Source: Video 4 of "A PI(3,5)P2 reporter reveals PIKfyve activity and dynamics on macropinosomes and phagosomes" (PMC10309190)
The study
The authors characterise the Dictyostelium protein SnxA as a live-cell probe for the lipid PI(3,5)P2, which the kinase PIKfyve makes from PI(3)P, and use it to study maturing phagosomes and macropinosomes in Dictyostelium amoebae.

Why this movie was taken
It compares the two lipids, substrate and product of PIKfyve, on one phagosome. Living wild-type (WT) Dictyostelium cells co-express 2xFYVE-RFP (magenta, reports PI(3)P) and SnxA-GFP (green, reports PI(3,5)P2). They are offered yeast, which are unlabelled and so not directly visible; an asterisk marks the yeast being followed. Three panels show the same field: left 2xFYVE-RFP, middle SnxA-GFP, right the merge. Spinning-disc microscopy according to the caption, one image every 10 s, played at five frames per second. The printed clock runs from -60 s to 540 s; zero is presumably engulfment, though the caption does not say so. Scale bar 2 µm.

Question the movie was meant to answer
Does each probe appear around the marked yeast, when, and how does the signal of each change over time relative to the other?

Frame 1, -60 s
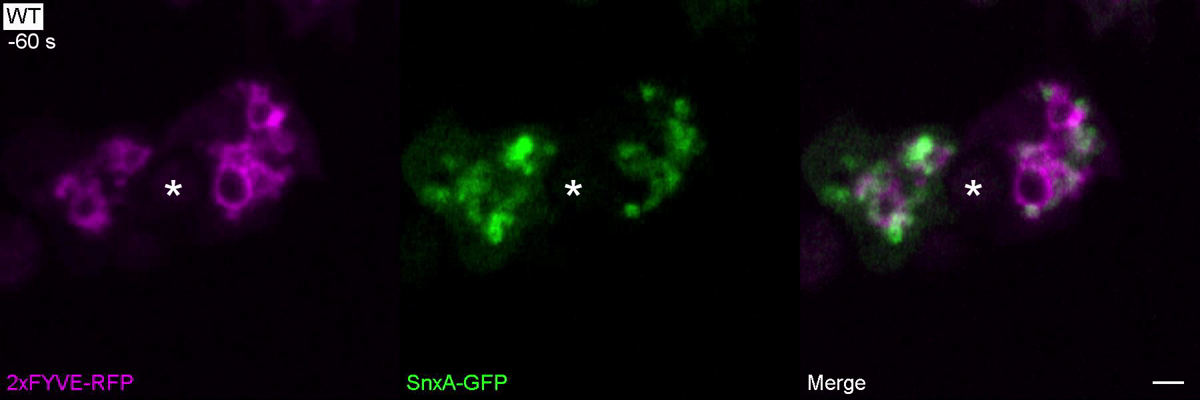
Dictyostelium amoebae eat by wrapping plasma membrane around particles and by gulping fluid into macropinosomes. Each new compartment then changes its lipid identity as it matures. In work on these and other cells, the PI3-kinase Vps34 makes PI(3)P soon after internalisation, and PIKfyve phosphorylates it to PI(3,5)P2, which supports further maturation, fusion and digestion. Here 2xFYVE-RFP binds the substrate and SnxA-GFP the product, so following both on one phagosome should show when PIKfyve's product builds up relative to PI(3)P.

At one minute before zero, the membrane next to the marked yeast carries neither lipid detectably: no ring of either probe surrounds the asterisk, as expected if the yeast is still outside or only being enclosed. The cells on either side already hold busy endocytic systems. The one on the right has a large vesicle with a strong PI(3)P rim and little SnxA, while SnxA concentrates on small neighbouring compartments, some also bearing PI(3)P. Such vesicles are probably at different stages of maturation, though one frame cannot give their ages. The left cell has more diffuse SnxA-GFP, probably unbound cytosolic probe, so brightness should not be compared directly between cells. Which cell will take the yeast is not yet clear, although faint 2xFYVE haze from the right cell reaches toward it.

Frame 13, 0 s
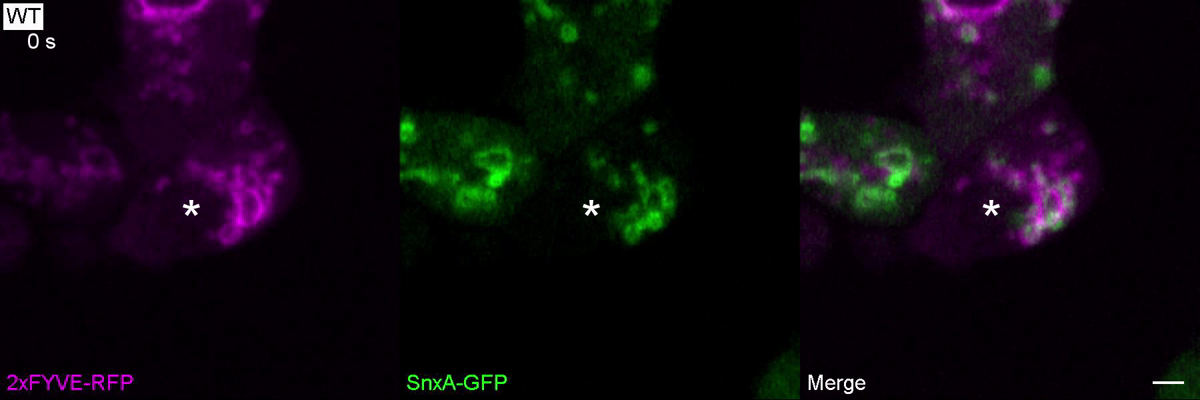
The right-hand cell is the one engulfing the marked yeast. Its faint, unbound 2xFYVE-RFP outlines cytoplasm that extends around the dark yeast, and by 0 s this separates the yeast from the left cell, which draws back. Actin-driven extension of a phagocytic cup probably does this work, though neither probe reports actin or shows directly whether the cup has sealed. No continuous 2xFYVE or SnxA ring lines the yeast even at 0 s, so neither PI(3)P nor PI(3,5)P2 has built up detectably there. This fits a membrane still close to plasma membrane in identity.

Meanwhile, the cell's older PI(3)P-rich vesicle keeps its strong rim until about -30 s, turns angular, then is lost among a crowd of small vesicles by -20 s. It may have shrunk, fragmented or left the optical section. Many vesicles in that cluster carry both probes at 0 s, so the cell already makes PI(3,5)P2 elsewhere, and its absence around the yeast is local.

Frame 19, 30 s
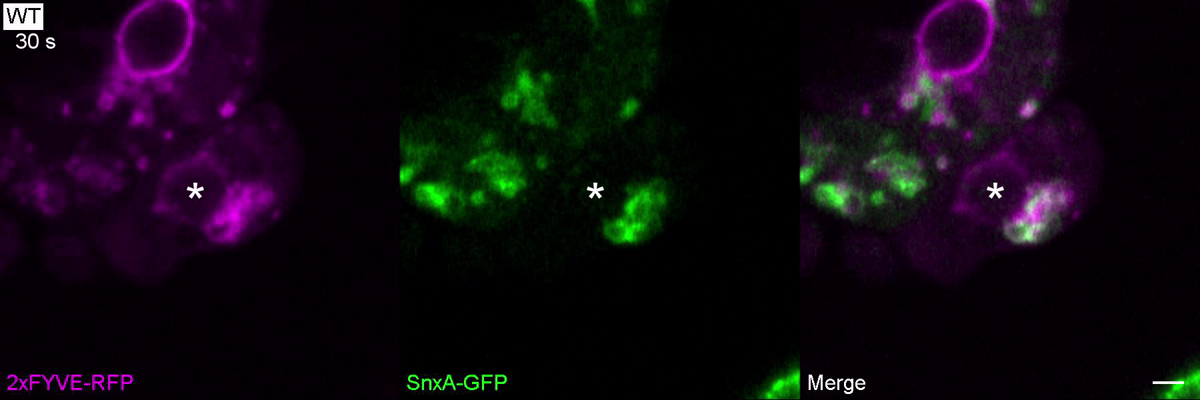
The new phagosome is acquiring PI(3)P, the first step of its maturation, and has no detectable PI(3,5)P2 yet. At 10 s 2xFYVE lines only part of the yeast, and a few SnxA-bearing streaks lie along the same side. These are probably older vesicles pressed against the phagosome, since SnxA is gone from there by 20 s. 2xFYVE then forms an irregular, folded arc, and by 30 s a thin, nearly complete, angular ring with no matching SnxA. This fits Vps34 making PI(3)P on a recently sealed membrane, though fusion of PI(3)P-carrying vesicles could contribute.

The cell's vesicles carrying both lipids gather into a tight cluster against one side of the phagosome. They could later deliver membrane or PIKfyve, but no fusion is visible.

In the cell above, a large vesicle coming into view also has a strong PI(3)P rim without matching SnxA, while small SnxA-positive vesicles gather beside it. PI(3)P without detectable PI(3,5)P2 is therefore not unique to the marked phagosome.

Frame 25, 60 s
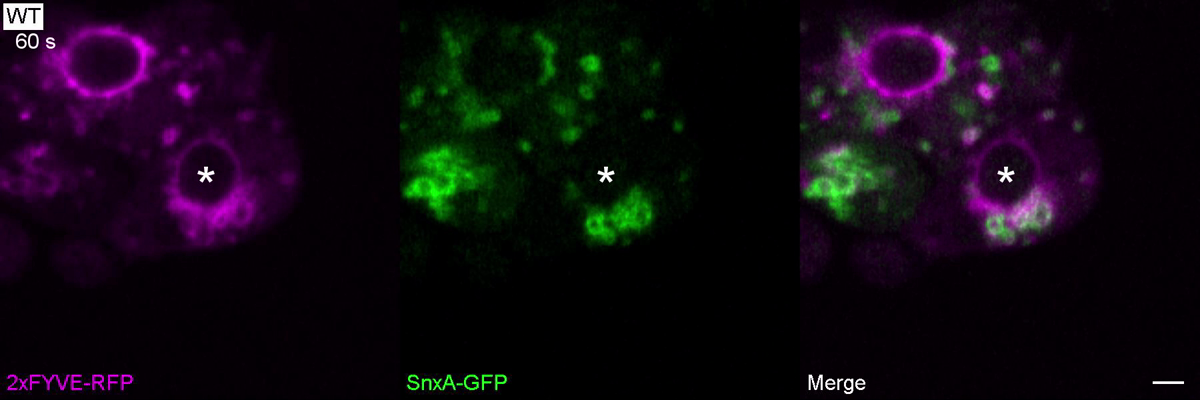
The phagosome is consolidating its PI(3)P identity while PI(3,5)P2 remains undetectable on it. The angular membrane of 30 s rounds up by 40-50 s into a smooth 2xFYVE ring closely following the yeast, perhaps as the cup's surplus membrane is retrieved or as the membrane relaxes after sealing. SnxA still shows no matching ring, so if zero marks engulfment, the product lags its substrate by at least a minute.

Small 2xFYVE-positive vesicles with little SnxA gather at the rim. One sits beside it at 40 s, more touch it at 50 s, and by 60 s that flank and the base are thicker and brighter. They may be docking and adding PI(3)P-bearing membrane, or budding away; 10 s sampling cannot tell.

The dual-lipid cluster shifts to the phagosome's base and resolves into small SnxA-rimmed vesicles, adjacent but still distinct. In the cell above, SnxA-positive vesicles similarly line one side of the large PI(3)P vesicle, whose own rim stays without continuous SnxA.

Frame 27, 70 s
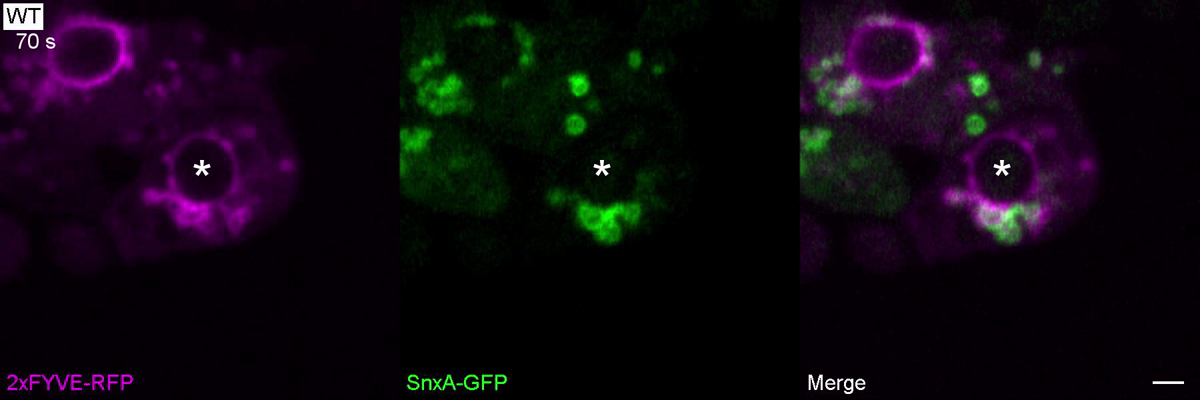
The phagosome stays PI(3)P-rich without a PI(3,5)P2 ring of its own, but contact with the older dual-lipid vesicles has tightened. By 70 s SnxA-rimmed vesicles pack directly under the phagosome's base, with weaker SnxA signal reaching a little way up its flanks. The signal still resolves into small vesicle outlines and the rest of the rim has none, so it probably marks docked neighbours rather than PIKfyve product in the phagosome membrane. Such contact could precede fusion, but no merger is visible. 2xFYVE keeps its ring, now with small knobs that could be arriving vesicles or budding membrane.

Between the phagosome and the large PI(3)P vesicle above, two small vesicles show clear SnxA rims with little 2xFYVE, the reverse of the young phagosome. They may be older compartments that have lost most of their PI(3)P. The left cell's SnxA cluster has largely left its former position, most likely by moving within the cell or out of the optical section.

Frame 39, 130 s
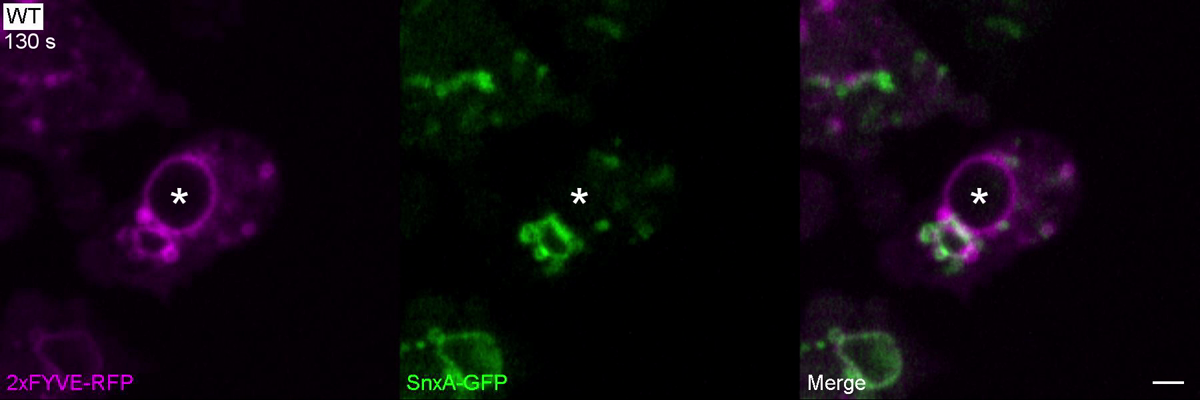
The phagosome goes on enriching PI(3)P without a detectable PI(3,5)P2 ring. Its 2xFYVE ring is smoother and about a quarter to a third brighter at 130 s than at 70 s, while its size stays the same, so PI(3)P is still being added well after the ring first looked complete. SnxA remains confined to neighbouring vesicles. If zero marks engulfment, PIKfyve's product now lags its substrate by at least 100 s, so PI(3)P alone does not immediately bring PI(3,5)P2.

The docked vesicles are more dynamic than a stable contact would suggest. They spread into separate SnxA rims by 90 s and then regroup. From about 110 s a larger compartment appears at the phagosome's base, and by 130 s it carries both lipids and is ringed by small SnxA-positive vesicles. Small vesicles may have fused to make it, or it may be an older compartment moving into focus. It stays distinct from the phagosome.

The upper cell separates, taking with it the SnxA-rich, PI(3)P-poor vesicles noted at 70 s, so they were probably never the phagocyte's. A cell entering below has a large compartment with both probes, showing that SnxA can line large membranes.

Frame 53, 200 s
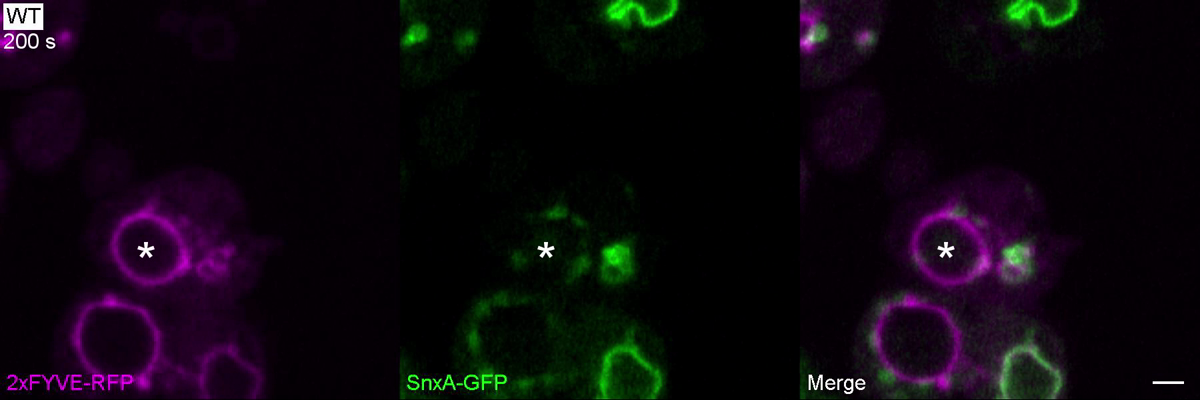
The phagosome remains PI(3)P-rich, with a smooth, continuous 2xFYVE ring and still no continuous SnxA ring, about 170 s after its PI(3)P ring became nearly complete. What changes is its neighbourhood. The dual-lipid compartment at the base reappears as an angular ring at 150 s, then gives way to clustered small vesicles by 170 s; it may have fragmented or left the focal plane. SnxA-positive vesicles redistribute, and by 200 s faint patches lie on several sides of the phagosome. These are more likely docked or flattened vesicles than PIKfyve product in its own membrane, though early local patches cannot be excluded.

The cell below makes a useful comparison: apparently in the same cytoplasm, one large compartment has a strong PI(3)P rim with only patchy SnxA around it, while another has strong SnxA and weaker 2xFYVE. Lipid identity is therefore set compartment by compartment, and lack of free SnxA probe cannot explain a bare rim in that cell. These probably represent earlier and later stages of maturation.

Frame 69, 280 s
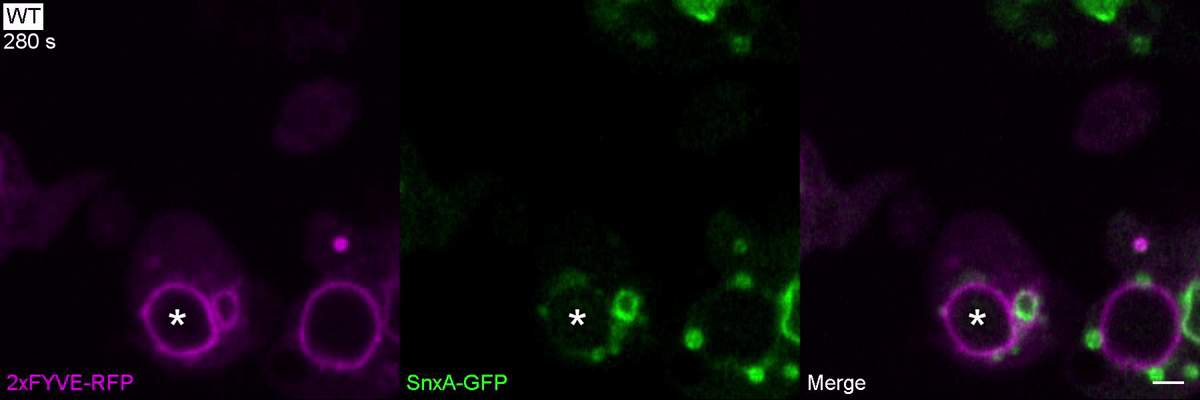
The phagosome keeps its PI(3)P identity and may still be adding to it: its unbroken 2xFYVE ring is, if anything, slightly brighter at 230-260 s than at 200 s. PIKfyve's product still forms no continuous SnxA ring, about 250 s after the PI(3)P ring was nearly complete. Until 260 s SnxA at the rim is limited to small spots that come and go and look like docked vesicles. At 270-280 s thin, faint SnxA arcs also follow the base and top of the rim itself. They may be the first PI(3,5)P2 in the phagosome's own membrane, or vesicles flattened against it.

The dual-lipid vesicles at its flank scatter at 210 s and regroup at 220 s. By 230 s a single larger vesicle carrying both lipids stands out there and rounds up by 240-250 s, perhaps formed by fusion among them, or brought into focus. It lies against the phagosome by 260 s and is still a separate ring at 280 s, so contact has not produced visible fusion.

The neighbouring cell moves away; its large PI(3)P compartment is similarly studded with SnxA-positive vesicles while its own rim stays largely bare.

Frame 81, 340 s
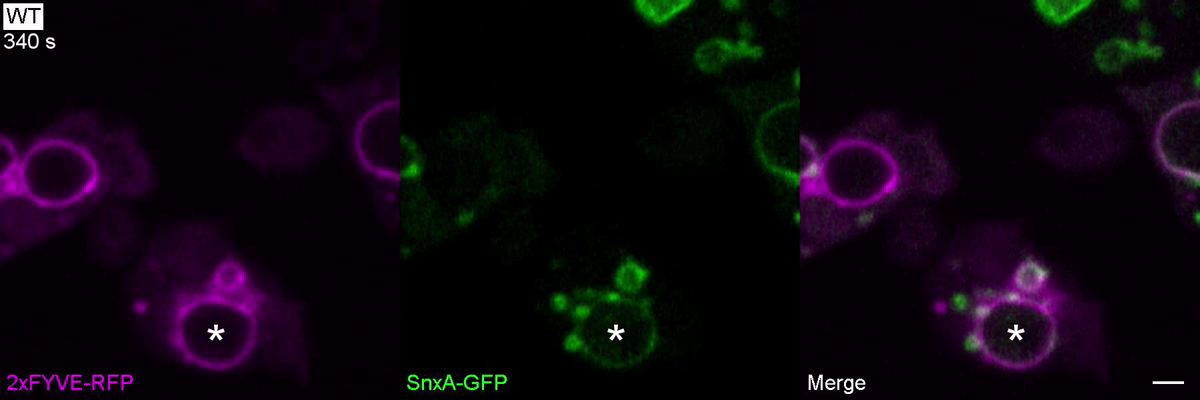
The marked phagosome now clearly shows PIKfyve's product in its own membrane. SnxA-GFP follows much of the rim at 290-300 s, is nearly continuous by 310-320 s and remains a thin ring at 330-340 s. PI(3,5)P2 thus becomes clear more than 4 min after the PI(3)P ring was almost complete. In other Dictyostelium cells SnxA typically reaches phagosomes about 120 s after engulfment [PMC13143211], so this phagosome makes the switch late.

2xFYVE still rings the yeast and is near its brightest at 310-320 s, so PI(3)P is not simply used up; PIKfyve probably converts only part of it, or Vps34 replenishes it. SnxA rises around much of the rim within tens of seconds, fitting synthesis in place, although small vesicles could contribute by fusing. The prominent dual-lipid vesicle is hard to tell from a row of small vesicles at 290 s, but a round one lies beside the phagosome again from 300-310 s and is still separate at 340 s.

The right-hand neighbour's large PI(3)P compartment also gains a SnxA rim, while one in the cell entering at left remains largely bare, again showing that each compartment keeps its own timing.

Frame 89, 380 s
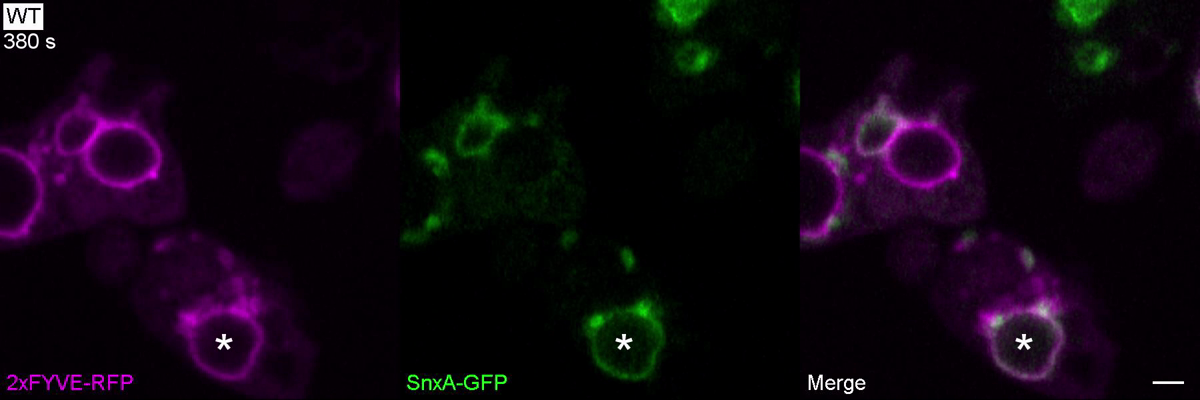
The phagosome moves from first traces of PI(3,5)P2 to a clear dual-lipid identity. Its SnxA ring stays thin through 350-360 s, then becomes a clear, continuous outline by 370-380 s, about one and a half times as bright as at 340-350 s. 2xFYVE still rings the same membrane, somewhat below its 310-320 s level, so PI(3)P has been at most partly converted.

A second change is on one face of the phagosome. From 340 s, and most strongly at 350-360 s, irregular PI(3)P-rich, SnxA-poor membrane piles up there, then shrinks to patches on the two shoulders by 380 s. It could be younger endosomes docking, or PI(3)P-bearing membrane leaving the phagosome; its direction of travel is not resolved.

Separate SnxA neighbours are also lost. At 360 s several SnxA vesicles, including a round dual-lipid one, touch the phagosome; by 380 s only patches remain on its shoulders. In other Dictyostelium cells such SnxA-positive vesicles dock and fuse as the phagosome gains SnxA [PMC13143211], so delivery alongside synthesis in place is plausible. No merger is resolved here, however, and some may have left focus.

In the left-hand cell, a smaller compartment carrying both lipids presses against a large PI(3)P compartment that still lacks SnxA, so contact alone does not transfer the product.

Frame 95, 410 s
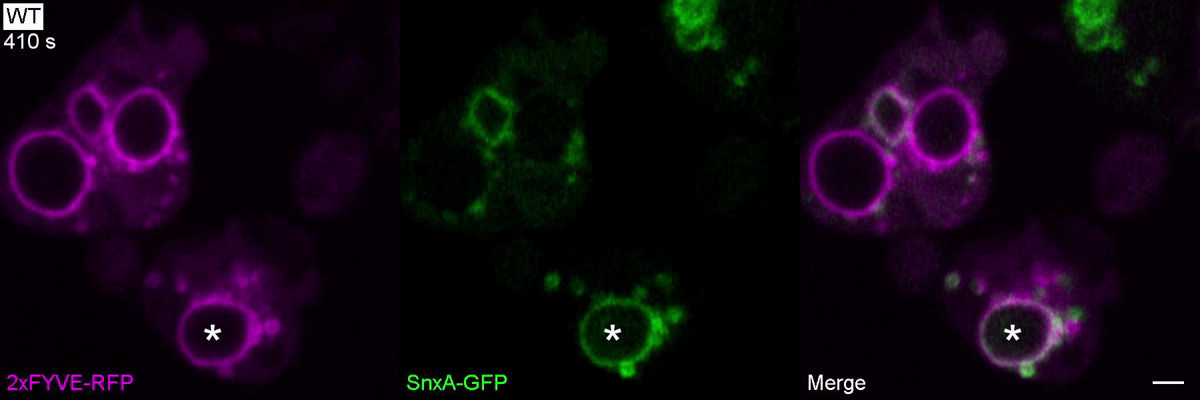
The phagosome settles into a dual-lipid state while still gaining some product: its SnxA-GFP ring is slightly brighter at 390-410 s than at 380 s, and 2xFYVE-RFP still lines the same membrane without a clear further fall. PIKfyve's product therefore coexists with its substrate for at least these 30 s, fitting partial conversion or continued PI(3)P supply by Vps34.

The SnxA-positive vesicles have not all been absorbed. The two shoulder patches of 380 s become one wedge on a single flank by 390 s, extend to a second site near the base by 400 s, and by 410 s resolve into several small vesicles around that flank, the base and the cytoplasm above. This weakens the case that all the neighbours lost at 380 s were fusing; many had probably regrouped, flattened or left focus, though some fusion, or budding from the phagosome, remains possible.

In the left cell, two large PI(3)P compartments still lack continuous SnxA despite adjoining SnxA-positive vesicles and a smaller dual-lipid compartment.

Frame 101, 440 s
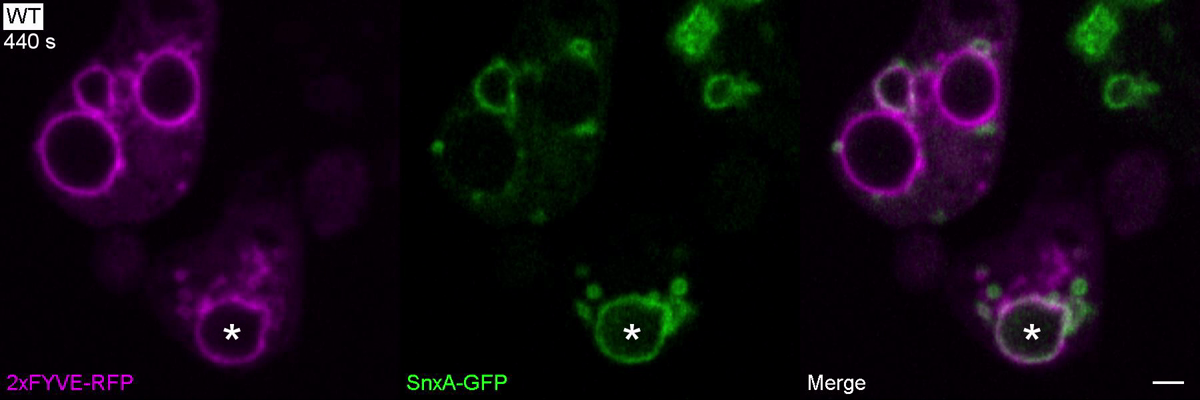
The marked phagosome holds its dual-lipid state, about two minutes after its SnxA ring became nearly complete, and PI(3,5)P2 is still accumulating: the SnxA-GFP ring is a little brighter at 440 s than at 410 s. 2xFYVE-RFP persists around the whole rim. It is lower than at 310-320 s and dimmer than the rims in the left cell, but over this interval it falls by only about a tenth, no more than it varies between images, so a further loss of PI(3)P is not yet established.

A round dual-lipid vesicle presses against one shoulder at 420 s and the phagosome flattens on that side by 430 s; by 440 s the phagosome is rounder and small SnxA vesicles flank both shoulders. The vesicle may have fused, fragmented or left focus. Vesicles with PI(3)P but little SnxA also gather above, probably younger endosomes.

In the left cell, small SnxA vesicles dock on both large PI(3)P compartments, whose own rims stay bare, again showing that docking alone does not confer PI(3,5)P2. The upper right cell shows strong SnxA with only a trace of 2xFYVE on its vesicles, so it probably expresses that probe very weakly and says nothing about PI(3)P loss.

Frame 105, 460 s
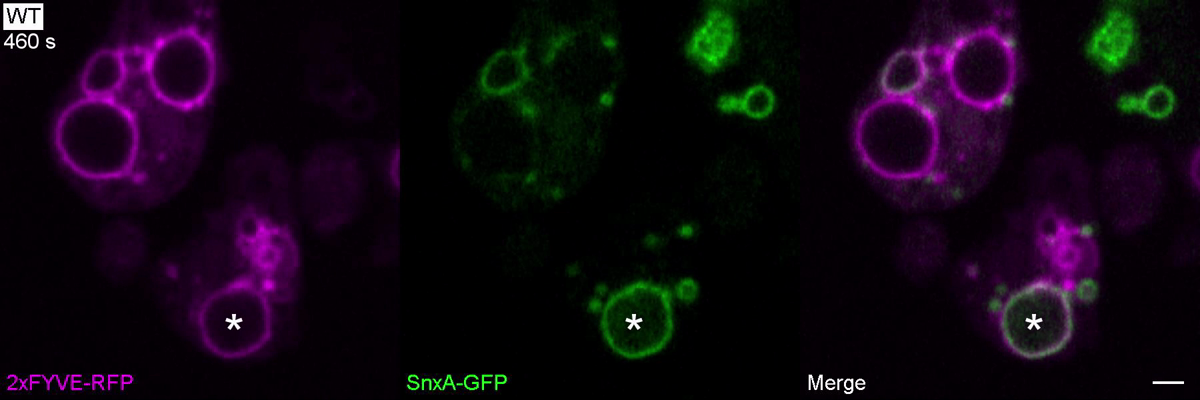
The phagosome's PI(3,5)P2 now clearly belongs to its own membrane. The SnxA mass on its flank at 440 s resolves by 450 s into a round vesicle at the shoulder, and by 460 s this vesicle, smaller in the section, sits just off the rim. The phagosome is left with a smooth, continuous SnxA ring of similar strength, so docked neighbours cannot account for it. 2xFYVE still lines the whole rim, but more faintly, about an eighth below 440 s, while the left cell's rims hold steady. PI(3)P has therefore probably declined on this compartment without being exhausted.

Above it, small vesicles with strong PI(3)P and little SnxA become distinct rings at 450 s and a tight cluster by 460 s, so this cell still has 2xFYVE to bind new or younger endosomes, although these could compete for it. In the left cell, both large PI(3)P compartments still lack continuous SnxA.

